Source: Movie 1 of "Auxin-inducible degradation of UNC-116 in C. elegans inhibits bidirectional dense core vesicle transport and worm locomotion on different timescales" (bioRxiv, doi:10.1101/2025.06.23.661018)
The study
The authors tag endogenous UNC-116 with an auxin-inducible degron, so that adding synthetic auxin (K-NAA) triggers its degradation in cells expressing TIR1. They examine cargo transport in neurons and worm locomotion.

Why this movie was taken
It compares dense core vesicles (DCVs) in the proximal part of the ALA axon of day 1 adults (recovery worms imaged a day later), genotype unc-116(deg);nTIR1;ida-1::gfp, where TIR1 is pan-neuronal. IDA-1::GFP labels a DCV membrane protein; contrast is inverted, so GFP signal is dark on a pale background. Five stacked strips, top to bottom: control (no K-NAA); 1 h K-NAA; 4 h K-NAA; 24 h K-NAA; 24 h recovery after 4 h K-NAA. Worms are immobilised with tetramisole; single-plane spinning disc imaging, streamed at 156 or 184 ms per frame. The printed clock (m:s) runs from 00:00 to 01:00. Scale bar 5 µm. In the paper's kymographs the head is to the left; this is not stated for the movie.

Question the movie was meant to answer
How do DCVs behave in the proximal ALA axon under each K-NAA condition, and do the conditions differ in the amount or direction of movement?

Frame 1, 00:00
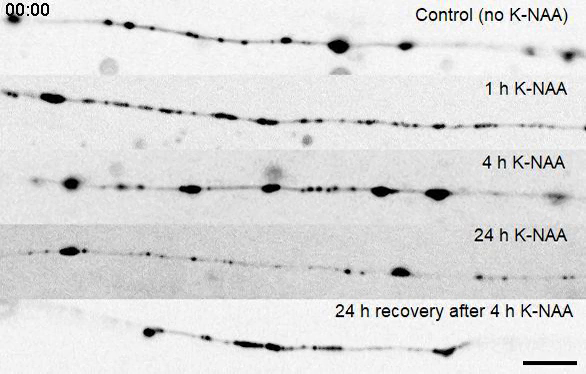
ALA is a neuron with its cell body in the head and long axons running toward the tail. It makes dense core vesicles (DCVs) in the soma and ships them along axonal microtubules, whose plus ends mostly point outward. From other work, UNC-104/KIF1A is the main outward DCV motor and dynein carries vesicles back, while kinesin-1 assists outward transport and also delivers dynein toward the axon tip. Degrading UNC-116 in neurons could therefore weaken traffic in both directions, and removing K-NAA tests whether newly made motor restores it.

At the start, every axon holds DCVs in two forms: small puncta, probably single vesicles or small groups, and large IDA-1::GFP accumulations, probably vesicles gathered at axonal swellings. The control axon has large accumulations too, so they are not in themselves a sign of motor loss. The 1 h axon is densely lined with puncta; the 4 h axon has several large accumulations with a row of puncta between two of them; the 24 h axon has small, sparse puncta between two large ones, perhaps reflecting reduced supply. The recovery axon again has dense clusters, though its ends leave the focal plane. With one axon per condition, these differences may be individual variation, and a single frame cannot show which vesicles are moving.

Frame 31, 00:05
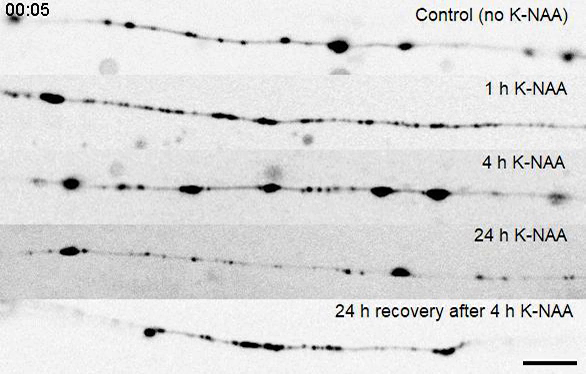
Most of the DCV pool is parked, but single vesicles already run along the control and 1 h axons at motor speeds. The large IDA-1::GFP accumulations hold their places, as expected of stores in axonal swellings, while a sparse mobile fraction passes between them.

In the control, one vesicle runs about 7 µm headward (if the head is to the left) within 2.5 s, near 2.8 µm/s, probably driven by dynein. Fainter vesicles move tailward between stores at a little over 1 µm/s, as expected of kinesins. Both speeds lie within the ranges reported for ALA, about 2.1 µm/s for dynein runs and 1.4 µm/s outward (PMC11423817).

The 1 h axon also shows headward runs. The longest covers about 7 µm and reaches the last prominent cluster by 00:05, which explains the IDA-1::GFP gathering beside it. Dynein-driven traffic therefore continues after 1 h of K-NAA. The 4 h row mostly jostles in place, the 24 h axon shows only faint, short tailward steps near its headward end, and the recovery clusters hold still. Five seconds in one axon each is too little to rank the conditions.

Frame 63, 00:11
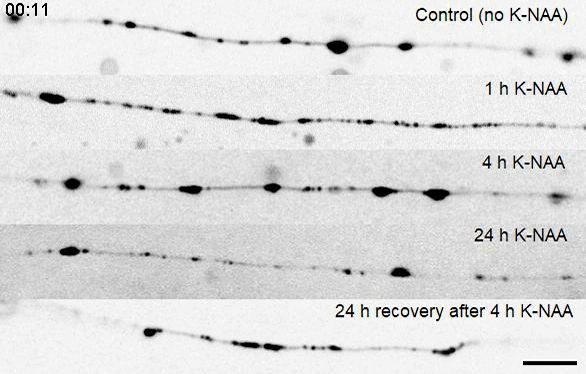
DCVs are now running in both directions in the control and 1 h axons, while the large stores stay put. In the control, a vesicle leaves the tailward side of the largest store, pauses once and reaches the next store after about 4.5 µm. From 00:09 another runs headward (if the head is to the left) through the row of small clusters at roughly 3.5 µm/s, too steady and fast for passive drift and probably dynein-driven.

In the 1 h axon, a vesicle runs headward at about 3 µm/s through the puncta tailward of the paired large accumulations, approaching the pair as the interval ends. Another moves tailward in steps, pausing, and joins the headward member of the pair near 00:09. Opposite motors are thus both active there.

In the 24 h axon, a faint vesicle leaves the headward store after 00:07 and moves about 5 µm tailward at near 1.2 µm/s, so outward traffic is not abolished, although it is dim and slower. In the 4 h axon the tailward puncta of the row smear without travelling, and slight defocus could contribute. Recovery puncta gather locally into a denser spot. No headward run appears in the 4 h, 24 h or recovery axon in this interval.

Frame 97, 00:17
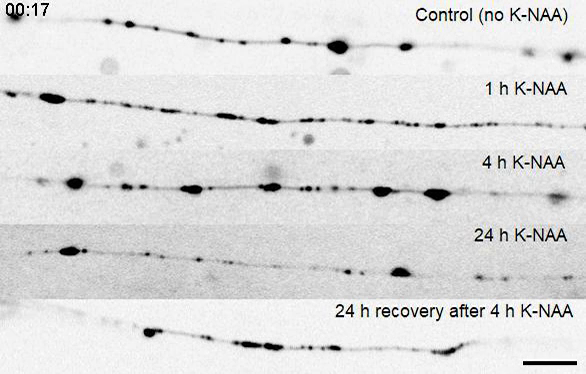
A DCV in the 1 h axon completes a long headward run (if the head is to the left). It passes through the paired large accumulations and travels on until about 00:17, covering some 25 µm at close to 3 µm/s since it began near 00:09. A continuous line of movement on both sides of the stores makes one vesicle likely, although its passage through them is hidden. Dynein transport after 1 h of K-NAA is therefore both fast and processive in this axon. The cluster just tailward of the pair loosens as and after the run crosses it, so some of that rearrangement may be vesicles joining or leaving the moving group.

In the control, the headward runner finishes by 00:12, and a brighter group moves tailward about 2 µm from a cluster toward the largest store, then pauses. Clusters thus release as well as capture vesicles.

In the 24 h axon, a faint vesicle continues tailward, and near 00:16 the most prominent punctum between the stores begins to shift tailward too. In the 4 h axon, the smeared puncta settle into a compact spot without travelling. The recovery clusters nearly hold still.

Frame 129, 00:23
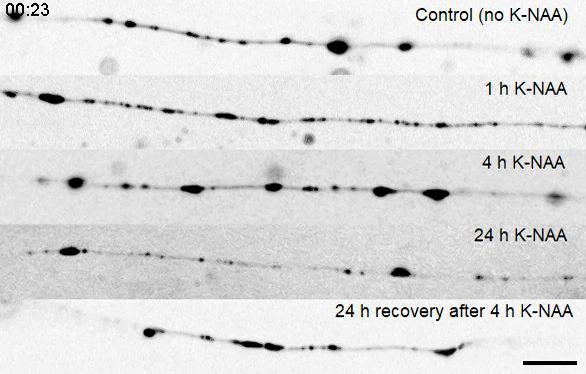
In the 1 h axon, long-range DCV traffic now goes tailward (if the head is to the left). A faint vesicle leaves the last prominent cluster soon after 00:19 and covers more than 10 µm at about 2.5 µm/s, faster than typical outward runs in ALA (PMC11423817) but within their spread. UNC-104 could drive it, as could UNC-116 that escaped degradation; the movie does not identify the motor.

The control also moves vesicles outward. The bright group that had paused beside the largest store runs into it by 00:18, a faint vesicle advances in steps along the headward stretch, and near 00:23 another starts from a cluster in the headward row.

The 24 h axon still carries slow outward movement. Its most prominent mobile punctum comes to rest by 00:19, about a micrometre tailward of where it had been held, and from 00:22 a fainter vesicle departs the same site in the same direction. In the 4 h axon, the small bulge beside the middle accumulation merges back into it, and no run is clear. The recovery clusters only shift slightly. Stores therefore persist while a thin stream of vesicles passes between them.

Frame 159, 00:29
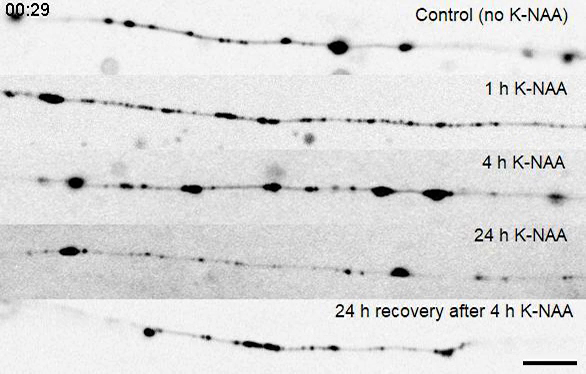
DCVs travel between capture sites along traceable paths, tailward (if the head is to the left) in every axon. The clearest is in the recovery axon. Just after 00:24, a vesicle or small group leaves a dense spot, runs about 4 µm in 1.5 s, near 2.7 µm/s, then stops and stays as a new distinct punctum. Outward transport and capture therefore both work in this axon a day after K-NAA removal.

In the control, a vesicle leaves one cluster of the headward row and reaches the next, about 3 µm tailward, within a little over a second. In the 4 h axon, a vesicle crosses the gap of just under 2 µm between two neighbouring puncta in under a second, and the receiving punctum stays darker afterward. Another moves tailward in steps toward the second store. In the 24 h axon a punctum is displaced about a micrometre and settles. Faint vesicles leave the tailward end of the 1 h axon at about 2.6 µm/s.

UNC-104 is a good candidate for outward movement that persists after 4 h, but residual UNC-116 remains possible. No clear headward run appears in any axon in this interval, control included, so its absence in treated axons is not yet informative.

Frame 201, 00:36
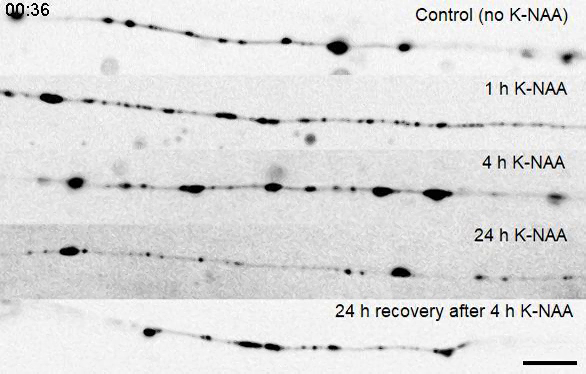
Both directions reappear in the control, while the treated and recovery axons send DCVs mainly tailward (if the head is to the left). From about 00:32, a control vesicle runs steadily headward from the far tailward stretch at about 2.6 µm/s, probably under dynein, and a second, slower one follows. A third moves tailward between the two largest stores. The control is therefore not a quiet axon, although its moving vesicles are faint beside the stores.

In the 1 h axon, a group advances tailward past the last prominent cluster between 00:30 and 00:33, and the IDA-1::GFP that had formed one dense spot is carried about 2 µm onward. This directed transfer helps produce the redistributed tailward row. A faint vesicle also passes tailward beyond the first large store.

In the 4 h axon, a vesicle emerges from the second store, runs about 2.5 µm tailward, then waits in the gap; the row beside the middle store condenses into one compact spot. In the 24 h axon, two faint vesicles advance tailward in short hops with pauses of a few seconds. In the recovery axon, one runs about 6 µm tailward at about 2.2 µm/s. Outward motors remain active in all of these axons.

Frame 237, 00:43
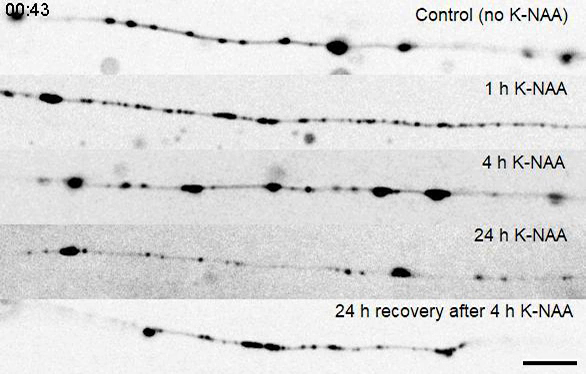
Control DCVs keep running headward (if the head is to the left), while visible movement in the other axons is mostly tailward. The fast control vesicle passes the store beyond the largest one and reaches the edge of the largest store by 00:39, about 19 µm from where it appeared. A second moves headward more slowly, at about 1.3 µm/s, and reaches the same neighbouring store near 00:43. Dynein traffic is thus readily visible without K-NAA.

In the 1 h axon, the compact cluster headward of the paired large accumulations splits, and the part that leaves moves tailward into a short row, a directed release. A faint vesicle also runs tailward from further headward.

In the 4 h axon, the vesicle waiting between the second and middle stores resumes its run near 00:39 and reaches the middle store by 00:42; shortly afterward one emerges on the far side, perhaps the same vesicle passing through. In the 24 h axon, a faint vesicle makes a tailward run of about 3 µm and stops. Several vesicles in the recovery axon leave dense spots tailward. Outward transport continues after 24 h of K-NAA, and no clear long headward run appears in the 4 h, 24 h or recovery axon here.

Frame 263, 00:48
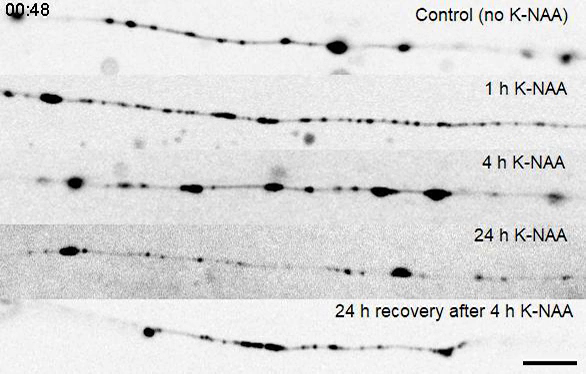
A control DCV changes direction. It moves about 3 µm headward (if the head is to the left) beyond the store next to the largest one, stops near 00:46 and returns tailward toward that store, so dynein and a kinesin probably act on the same vesicle in turn. Reversals are rare in ALA (PMC11423817). From the tailward side of that store, another vesicle sets off slowly tailward, so the same site is both receiving and releasing cargo.

In the 1 h axon, a vesicle runs tailward through the row left by the split cluster and approaches the paired large accumulations, covering about 6 µm in some three seconds. Further tailward, another makes a 2 µm hop and merges with a neighbouring punctum. Directed transport therefore accompanies the local regrouping.

In the recovery axon, a vesicle that had paused resumes tailward and reaches the sparse stretch before the last store, while another approaches the large pair. In the 24 h axon, a small punctum comes out of the tailward store and stops about a micrometre beyond it. The 4 h axon shows at most a faint tailward movement from the compact spot beside its middle store. All movement seen outside the control in this interval is tailward.

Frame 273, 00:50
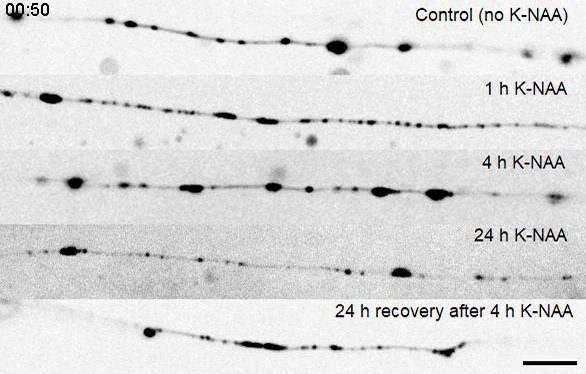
A DCV in the control continues slowly tailward (if the head is to the left) beyond the store next to the largest one, advancing about a micrometre in these two seconds. It is slower than most motor runs in ALA but keeps moving in one direction, so it is probably under intermittent or hindered motor traction. A second vesicle begins to leave the tailward side of the same store as the interval ends. That store evidently feeds outward traffic even though its own bulk does not visibly diminish.

In the 1 h axon, a faint punctum between the paired large accumulations creeps to the tailward member and meets it, and far tailward puncta change spacing slightly. These are short transfers rather than long runs.

The 4 h stores hold their outlines, with no vesicle clearly separating from the last one. The punctum released from the 24 h store stays parked beyond it, and the recovery axon shows no new run. Two seconds are too short to compare amounts of movement, but outward transport is visible in the control.

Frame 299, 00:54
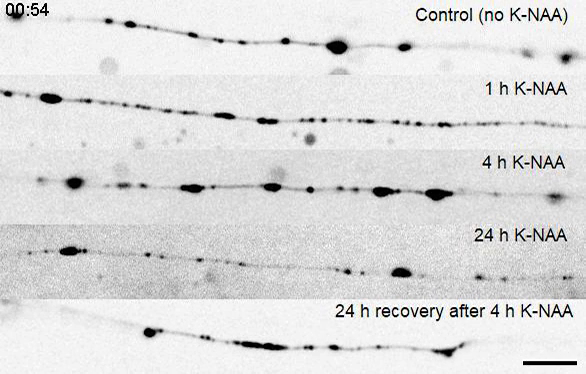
DCVs leave several stores tailward (if the head is to the left) in this interval. In the control, two vesicles move outward one behind the other in the stretch beyond the store next to the largest one. Near 00:54 another leaves a small cluster of the headward row and runs toward the next, which accounts for the fading of that punctum. Clusters thus lose vesicles to directed transport, and the release can be seen in the absence of K-NAA.

In the 4 h axon, a vesicle or small group is tugged out from the tailward side of the second-to-last store, hesitates at its edge, then crosses most of the gap of about 2 µm toward the last store. This is a traceable outward transfer, so some plus-end-directed motor activity, probably UNC-104 or residual UNC-116, remains after 4 h of K-NAA.

In the 1 h axon, the elongated spot just beyond the paired stores changes into closely spaced puncta, and a faint vesicle may leave the first large store tailward. In the 24 h axon, a faint punctum closes a gap of less than a micrometre to its tailward neighbour. The recovery clusters change little until a faint outward runner appears late.

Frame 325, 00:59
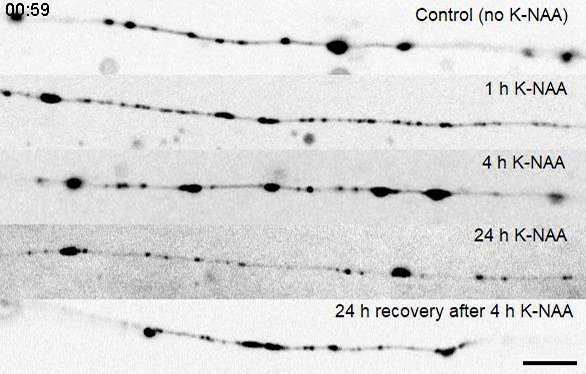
DCVs move in both directions in the control and mostly tailward elsewhere (if the head is to the left). The control vesicle released from the headward row passes the next cluster and slows further on. The slow runner beyond the stores reaches the clusters at the tailward end, and another vesicle starts headward from the same stretch.

The 4 h axon now shows a faint headward run. After the outward transfer reaches the last store at about 00:55, a dim vesicle approaches the same store from the tailward side, covering about 6 µm at roughly 2.5 µm/s before it arrives near 00:58. Some dynein-driven movement therefore probably remains after 4 h of K-NAA, although it is close to the visibility limit.

In the 24 h axon, a vesicle leaves one punctum and settles beside the next, about 1.5 µm tailward. Faint vesicles enter the recovery axon from its headward end, moving tailward at about 2 µm/s. In the 1 h axon, short tailward hops regroup the far row.

Over the minute, the large stores persist everywhere. Headward runs are plain in the control and at 1 h, scarce at 4 h and not seen at 24 h or in recovery. This fits weakened dynein traffic after UNC-116 loss, but one axon per condition cannot establish it.

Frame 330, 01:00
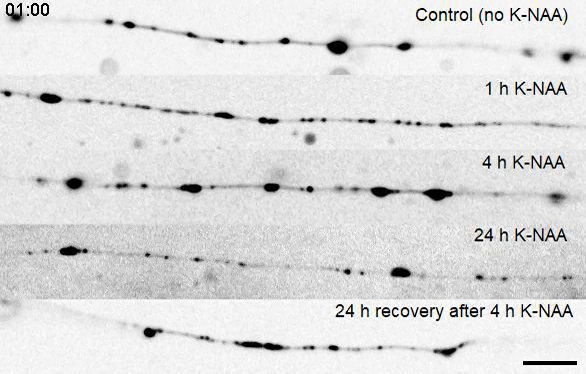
DCV transport is still under way as the minute ends. In the control, a faint vesicle completes a tailward run (if the head is to the left) along the headward stretch, near 2 µm/s, and joins the first small cluster there; a headward mover approaches the store next to the largest one. In the recovery axon, a vesicle crosses the gap tailward of the first store at about 2 µm/s, so rapid outward transport operates there a day after K-NAA removal.

In the 1 h axon, a vesicle that hopped tailward settles among the far tailward puncta, and the remaining spacing changes are close to flicker. The 4 h and 24 h axons show no clear run in this last second.

Every large store keeps its place, so the stationary bulk hides a small mobile fraction that is easy to miss. Outward movement in the recovery axon cannot by itself show rescue, because it was also visible after K-NAA, and no headward run appears there at the end.

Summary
ALA makes DCVs in its soma and sends them along axonal microtubules. From other work, UNC-104 drives much of the outward transport, dynein the return, and kinesin-1 (UNC-116) is needed for normal movement both ways (PMC11423817). In all five axons most IDA-1::GFP stays in large accumulations, probably vesicles held in swellings, while faint single vesicles run between them.

The control is active in both directions. Taking the head as left, vesicles run headward at about 3 µm/s at 00:00, 00:09 and 00:32, others go tailward, and one reverses at 00:46. The 1 h axon also carries both, with a headward run of about 25 µm from 00:09 to 00:17 and a tailward run of more than 10 µm from 00:19. The 4 h axon shows fewer, mostly tailward hops with long pauses (00:25, 00:32, 00:39, 00:54) and one faint headward run at 00:56. The 24 h axon shows only sparse tailward steps (00:07, 00:31, 00:37). The recovery axon has several rapid tailward runs, such as those at 00:24 and 00:34.

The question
The movie answers this for these five axons. Counting moving segments, several of which can belong to one vesicle, tailward to headward numbers are about 33:18 in the control, 33:21 at 1 h, 14:3 at 4 h, 12:0 at 24 h and 19:0 in recovery. Movement is thus similar at 1 h, lower at 4 h and 24 h, and partly higher again in recovery, though visible axon lengths differ. The larger change is direction: headward runs become scarce at 4 h and are not seen at 24 h or in recovery, while tailward ones persist. A headward vesicle as bright as the tailward ones would have been about as easy to see, but dimmer ones could be missed. This fits UNC-116 supporting dynein-driven return, as expected if kinesin-1 carries dynein outward (PMC4893161); the movie shows neither motor. Recovery of outward movement is visible, return movement is not. One axon per condition, an unstated orientation and crowding at 1 h leave the general effect to kymographs from many worms.

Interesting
1. In the 1 h axon, the long headward runs all finish by 00:17, and the later long runs go tailward. This could be chance, or return traffic failing as UNC-116 is lost. Confidence is moderate for the order and low for the cause. Test: image the same axons continuously from 30 min to 4 h of K-NAA.

2. At 4 h and 24 h, outward vesicles stop and start: one at 4 h waits over six seconds between the second and middle stores, and vesicles at 24 h advance in hops of 1 to 3 µm. UNC-104 alone may detach more often. Confidence is moderate for the pauses and low for the cause. Test: compare pause times and run lengths across conditions, with UNC-104 depleted as well.

3. Stores and small clusters both release and capture vesicles without visibly shrinking. In recovery, a vesicle leaves a dense spot at 00:24 and stays at a new site for the rest of the minute. A stable core with a small exchanging pool would explain this. Confidence is high for that capture and low for the core. Test: FRAP of whole and partial stores with a microtubule marker.

